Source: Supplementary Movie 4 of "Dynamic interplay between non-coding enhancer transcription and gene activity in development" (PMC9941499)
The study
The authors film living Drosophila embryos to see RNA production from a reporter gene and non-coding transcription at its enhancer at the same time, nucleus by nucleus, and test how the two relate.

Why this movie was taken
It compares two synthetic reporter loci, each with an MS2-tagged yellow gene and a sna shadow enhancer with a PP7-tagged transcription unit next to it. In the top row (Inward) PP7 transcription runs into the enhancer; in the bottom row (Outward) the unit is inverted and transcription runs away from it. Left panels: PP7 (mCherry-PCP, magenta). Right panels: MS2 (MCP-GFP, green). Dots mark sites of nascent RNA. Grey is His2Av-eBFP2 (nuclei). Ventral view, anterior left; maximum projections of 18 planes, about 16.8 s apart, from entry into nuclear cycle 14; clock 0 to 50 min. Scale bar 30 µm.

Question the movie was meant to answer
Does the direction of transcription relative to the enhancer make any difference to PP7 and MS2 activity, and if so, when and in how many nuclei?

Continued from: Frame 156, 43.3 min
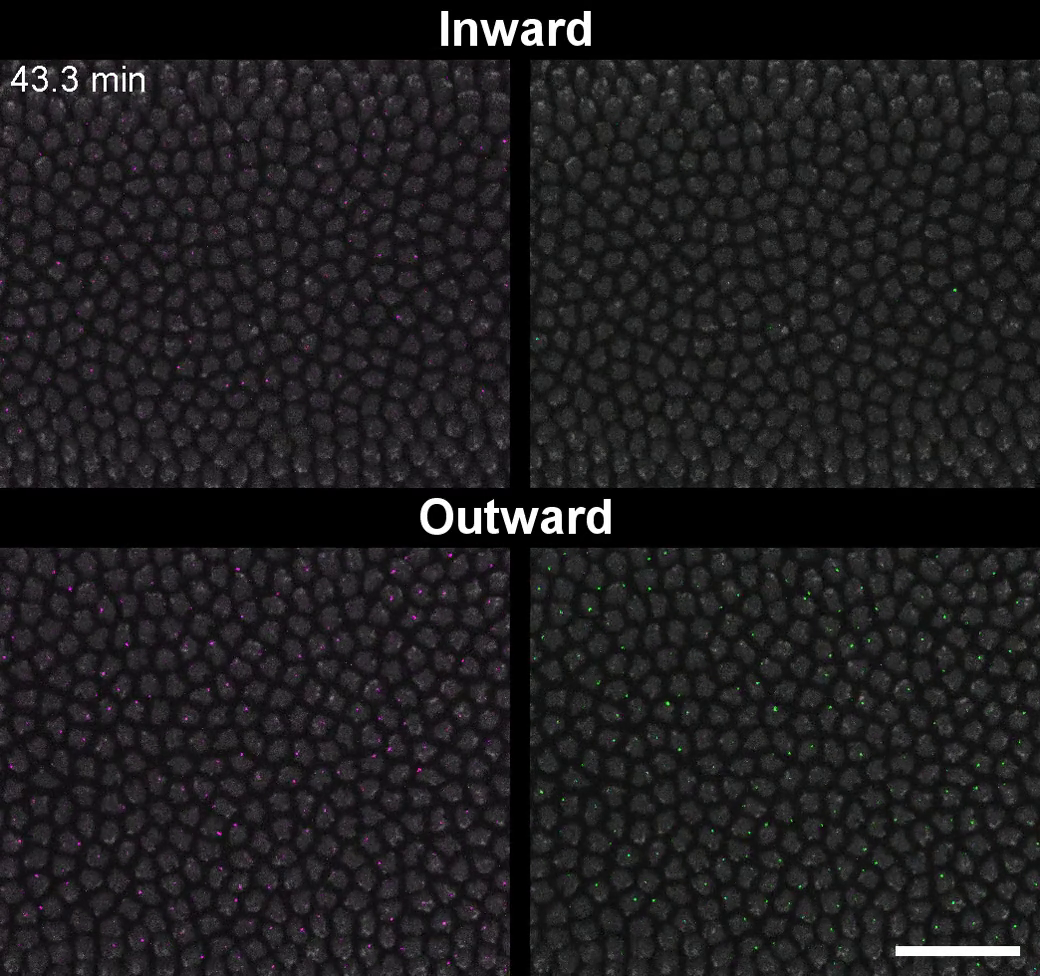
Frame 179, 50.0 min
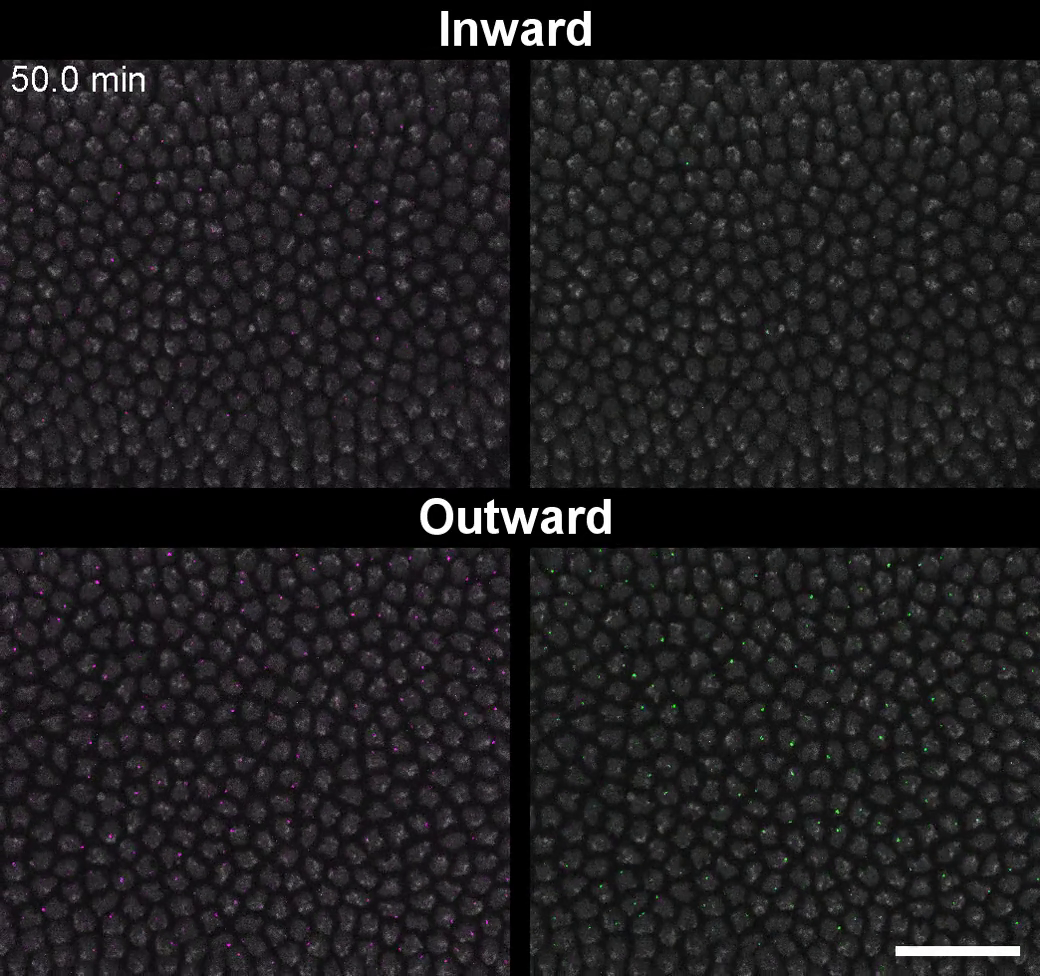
The Inward enhancer ends the movie rarely able to drive yellow, while the Outward enhancer still supports both promoters. Inward yellow first recovers briefly: the posterior MS2 dot lasts until about 45 min, others join it at the anterior edge and farther posterior, and the faint dot near the middle strengthens again from about 45 to 48 min, so four to six nuclei fire together from about 44 to 46 min. Most then go quiet, leaving one clear anterior dot, present since about 48.5 min, and a faint one near the middle. Yellow therefore remains inducible, but rarely. PP7 has thinned to about 25 scattered, mostly weak dots, and its fall without lasting recovery of yellow argues against simple promoter competition, although bleaching or tissue depth could contribute.

Outward yellow has fallen from about 113 to 75 nuclei, with its brightest dots now in a central band, and PP7 from about 112 to 95. That enhancer's output may therefore be starting to wane as well. In other work, Snail itself represses transcription through this distal enhancer [PMC12402238], which could contribute to a late decline in both embryos.

No furrow is visible. Outward nuclei have not packed more tightly, and Inward nuclei are only slightly closer than at mid-cycle, so crowding cannot explain the difference. Across cycle 14, transcription running into the enhancer goes with an early and persistent reduction in yellow, but repeat embryos are needed to exclude embryo-to-embryo variation.

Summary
The two loci share one design: the sna shadow enhancer, known to be driven ventrally by Dorsal and Twist, sits beside yellow and a non-coding PP7 unit. Both are silent at 0 min, just after mitosis. As the nuclei swell, transcription restarts at about 2 to 3 min.

In Outward, both promoters reach over a hundred of some 340 nuclei by about 8 to 9 min. Yellow peaks near 150 at about 21 to 24 min and ends at about 75. Individual dots come and go while the population stays active, as expected of intermittent initiation.

In Inward, PP7 appears just as promptly and peaks near 125 nuclei at 8 to 10 min, but yellow never exceeds about twenty. It falls to about five at 21 to 22 min, returns to ten to fifteen at 26 to 28 min, drops to three to five at 34 min, and shows only a few dots thereafter, with a brief rise to four to six near 45 min. Inward PP7 dims from about 10 min and thins to about 25 nuclei by 50 min.

Polymerases crossing the enhancer probably disturb activator binding or clustering. Nuclei later become angular in both embryos, probably through cellularization, and no furrow forms.

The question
Yes, direction is associated with a large difference, visible by 6.4 min and lasting to 50 min. Active yellow nuclei number about 13 in Inward against 75 in Outward at 6.4 min, 12 against 140 at 15.1 min, 11 against 133 at 25.7 min, and 2 against 75 at 50.0 min. Among nuclei followed for most of the movie, about a quarter of Inward nuclei fire yellow for at least three frames, against over nine tenths in Outward. Inward dots are nearly as bright and somewhat briefer, so mainly the chance of firing falls. PP7 differs less: 107 against 95 nuclei at 6.4 min, then about 90 against 145 at 15.1 min and 25 against 90 at 50.0 min.

The movie shows one embryo per construct. Companion movies support the contrast: a locus whose PP7 unit also runs into the enhancer shows at most about 12 yellow nuclei in another embryo, and a locus without the PP7 start site shows 47 to 125 of about 290. Outward yellow is at least as widespread as in that control, so having a second active promoter nearby is not enough to suppress it. At a fly eve transgene, read-through from a flanking promoter also repressed, and turning that promoter around left little repression [PMC8102011]. This movie does not show activator binding, so interference at the enhancer remains an inference, and faint dots may be missed.

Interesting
Inward yellow does not lastingly recover as PP7 fades between 33.8 and 50.0 min. Early crossing might leave the enhancer weakened, or rare crossing may suffice. Declining Dorsal or Twist input, or Snail repressing its own distal enhancer [PMC12402238], could also lower output late, since Outward declines too. In a companion movie with a weak PP7 start site, yellow does rise as PP7 falls, which speaks against an obligatory lasting mark. I am moderately sure of the pattern but not the cause. Stopping PP7 transcription midway through cycle 14 would test for memory, alongside imaging of Dorsal or Twist at the locus.

Some Inward nuclei fire yellow without a comparably bright PP7 dot (27.1 and 43.3 min), which could mean escape when crossing pauses. The population gives this little support: yellow-active nuclei carry PP7 somewhat less often than neighbours before 14 min (38 against 48 per cent), but equally often from 21 to 29 min. Outward nuclei show the opposite early on (62 against 45 per cent). Confidence is low. Longer traces of both signals per nucleus, and a terminator before the enhancer, would test it.

Outward activity spreads gradually from a central band toward both lateral margins from about 10 min, while the centre slowly declines. Changing Dorsal or Twist input could explain this, as could tissue movement. Confidence is moderate for the spread and low for the cause; nuclear tracking with labelled Dorsal and Twist would decide.

